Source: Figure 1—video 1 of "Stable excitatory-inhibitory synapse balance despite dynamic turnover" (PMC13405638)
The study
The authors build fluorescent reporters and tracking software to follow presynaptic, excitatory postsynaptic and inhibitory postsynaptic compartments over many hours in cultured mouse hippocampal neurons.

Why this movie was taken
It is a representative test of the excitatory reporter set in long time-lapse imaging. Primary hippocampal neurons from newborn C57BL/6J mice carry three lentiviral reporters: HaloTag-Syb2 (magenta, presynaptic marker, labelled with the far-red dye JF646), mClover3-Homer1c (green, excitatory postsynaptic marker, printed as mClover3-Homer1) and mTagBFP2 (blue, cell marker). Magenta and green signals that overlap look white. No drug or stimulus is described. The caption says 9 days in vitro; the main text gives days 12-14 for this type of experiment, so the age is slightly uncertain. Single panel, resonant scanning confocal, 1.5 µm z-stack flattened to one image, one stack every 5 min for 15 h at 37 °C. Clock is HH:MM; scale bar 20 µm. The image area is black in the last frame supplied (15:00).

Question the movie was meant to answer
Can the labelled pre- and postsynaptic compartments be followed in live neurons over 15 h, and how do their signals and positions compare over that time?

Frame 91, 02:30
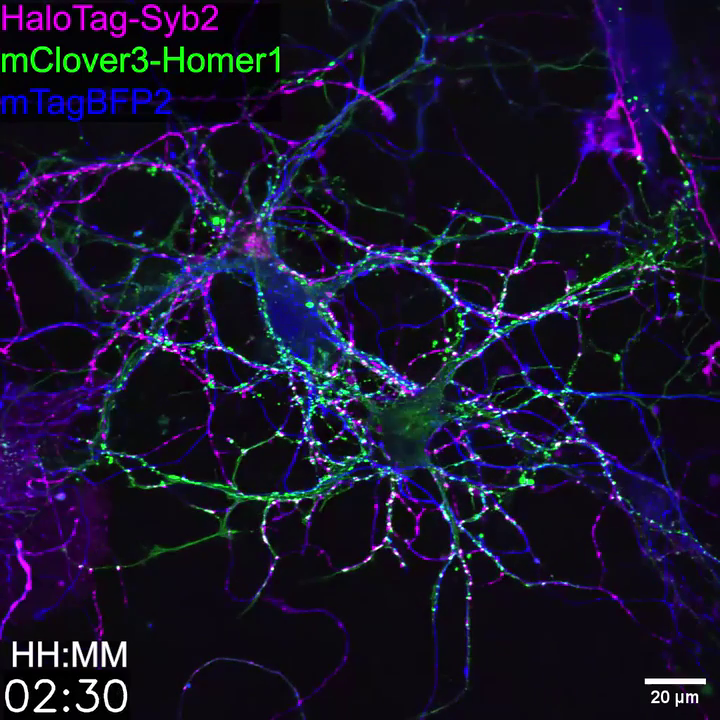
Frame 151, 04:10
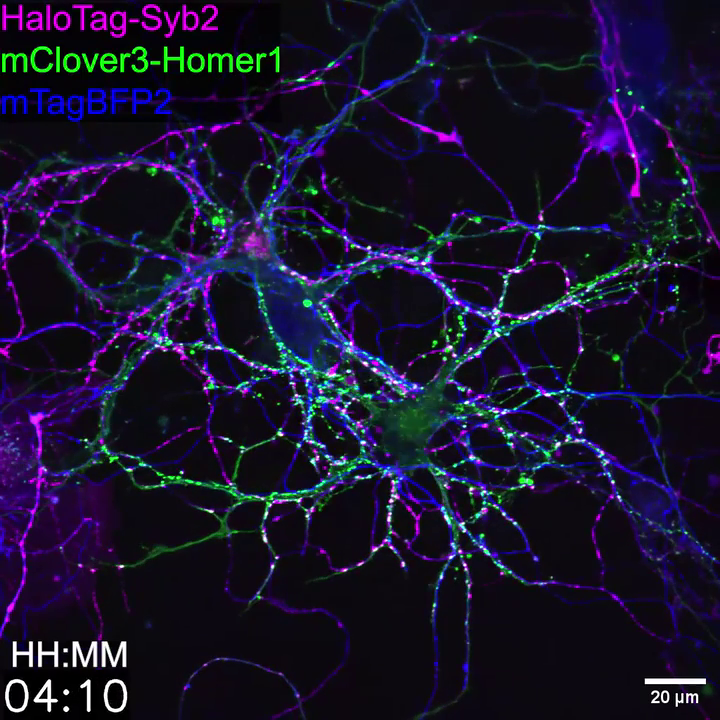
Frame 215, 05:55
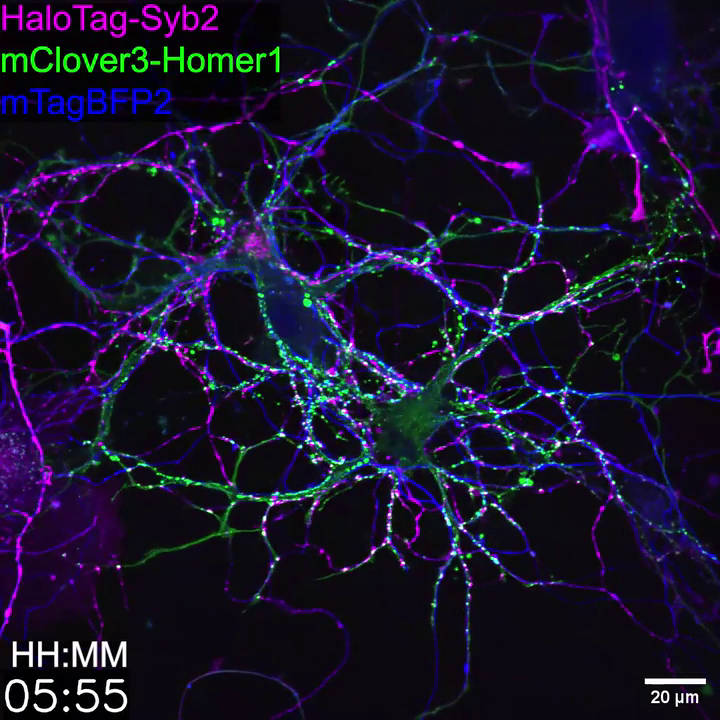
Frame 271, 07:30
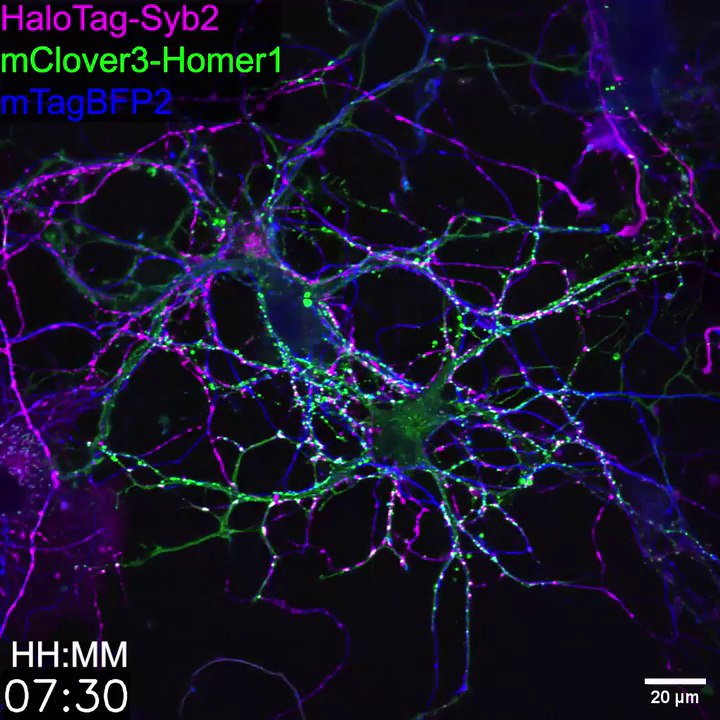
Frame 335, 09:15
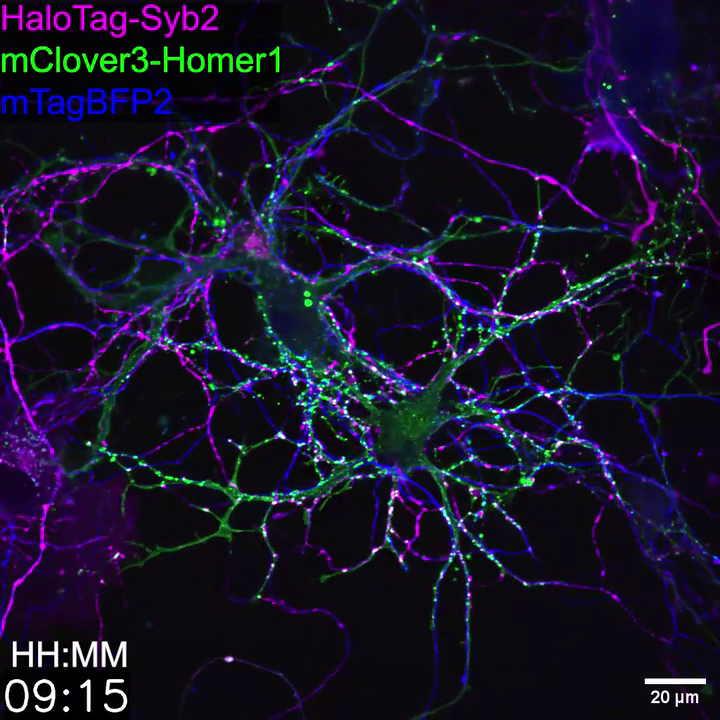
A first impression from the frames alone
Two large Homer1c clumps form hours apart, enlarge, then vanish in the same short interval. Seen: one clump appears at about 01:45-02:00 and a second by about 05:00. Both enlarge, shrink from about 09:15 and are gone by 10:10, while smaller puncta rows on the same soma persist. Different birth times with a shared disappearance suggest a common cause: dissolution of a scaffold condensate, a degradation event, or one unlabelled cell carrying both away. Known: Homer and Shank can form concentrated assemblies, and overexpressed scaffold can aggregate. Which applies here is unknown.

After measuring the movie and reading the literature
Two protein clumps vanish together over one neuron
Over one cultured neuron, two micrometre-sized clumps of a synapse scaffold protein appeared about three hours apart, grew in place and then shrank away together within about an hour, while that cell's blue marker dropped and its green background rose; whether they dissolved or left the thin imaged layer is not settled.

What could not be tested comes first: there is no raw z-stack, no unclipped intensity and no organelle or microglial marker. Whether the clumps dissolved, were degraded or left the 1.5 µm slab, and whether they lie inside this neuron, is therefore inference from one cell.

The sighting itself holds. Over the BFP-rich central soma one round Homer1c clump appears at 01:45 and a second at about 04:35. They reach about 2.6 and 2.0 µm and stay in place for hours. From about 09:10, 2 of 2 shrink where they are; their areas extrapolate to zero about ten minutes apart, and neither returns. Puncta rows on the same soma remain. Two other large blob sites also dim below threshold, one of them at 09:40, but stay visible to the end.

The first reader asked whether diffuse green rises. It does: modestly in the host soma (28 to 33) and strongly beside the clumps (about 44 to 75), in the same hour. This favours dissolution, with reservations. The soma rise is half complete before clump area is; a neighbour shows an equal step at 6.8 h; diffuse green did not fall while the clumps grew, and kept rising after they had gone.

A second change accompanies the loss. Between about 08:30 and 09:35 the host soma's BFP falls by about a third and its proximal dendrites dim too, with dendritic green flat. It is the largest such change among the regions compared, but not exclusive: the neighbouring soma and an upper-right region fall less at about the same time. Nor is it unique in time, since host BFP had more than halved over the first 7.5 hours. A shared cell-level cause is plausible, not shown.

The main rival is depth. A cell that shifts or reshapes would carry both spheres out of the slab together, and the dark nuclear area did shrink. Against this, the left rim and the field keep their correlation, the void centre is fixed, and BFP falls alike in nucleus and cytoplasm. I give dissolution about 50% and depth about 30%.

The paper does not describe this in the passages searched. Figure 1J shows the culture only at 0 and 15 h. None of the other four movies, two with Homer1c, shows a repeat, but that test is weak. The nearest paper opened reports droplets of over-expressed FAM81A in neurons. What remains new is one paired loss in one cell.

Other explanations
1. Depth: this cell shifted or changed shape so the slab (three 0.5 µm steps, extended depth of focus) lost both clumps and sampled other cytoplasm, about 30%. For: two spheres leaving a slab would shrink together; the nuclear void shrank 634 to 376 px from ~8.5 h and its green rose 13 to 16; green-image correlation at the right rim dipped to 0.69-0.73 for windows starting 9.5-10 h. Against: dips as low occur at other times (0.69 at 1.5 h, 0.68 at 11.5 h) and the left rim and field are steady; soma width at one row 66 to 68 px and void centre unchanged; BFP falls alike in void and cytoplasm (63 to 42, 65 to 45) and along dendrites whose green is flat. The width measure is crude: the other two rows scatter by several px. 2. Degradation or autophagy, about 10%: predicts no diffuse rise; markers absent. 3. Unlabelled cell carrying both, about 6%: the clumps shrink in place. 4. Display, background or bleaching effect, about 4%: a small offset and weaker BFP falls elsewhere exist, but cannot remove two saturated clumps.

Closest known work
Nearest opened: PMC10919877 (passages): over-expressed FAM81A, a PSD protein, forms droplets followed by time-lapse in hippocampal neurons and HEK cells. Same: large assemblies of an over-expressed postsynaptic protein. Differs: other protein; no shared spontaneous loss in the passages read. Also opened: PMC8881602 (passages): depolarisation dissociates Homer1 from mGlu5 and Shank3; biochemical. Not opened, title and opening only: PMC2695780 (soluble amyloid-beta disassembles Homer1b and Shank1 clusters within 1 h), PMC10322149 and PMC10611757 (Homer in reconstituted PSD condensates), PMC11011872 (tonicity regulates MxA condensates). Left as new: two somatic Homer1c clumps with different birth times and a shared loss coinciding with a marker change, in one cell.

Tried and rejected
Field-wide focus jump: not supported. Whole-field loss of large blobs: not supported, two other sites dim but stay visible. Soma swelling: no clear width change, crude measure. Claims withdrawn from my first draft: that neighbours' BFP does not change (28 show smaller falls) and that the BFP fall is unique in time (a check shows earlier losses; the maps in a check start only at 6 h). Blob count in fig2-video1 invalid. Red and blue signal inside the clumps not interpreted, including the lower clump's shift from cyan to green (blue 196 to ~70), because colour-compression ringing is visible.

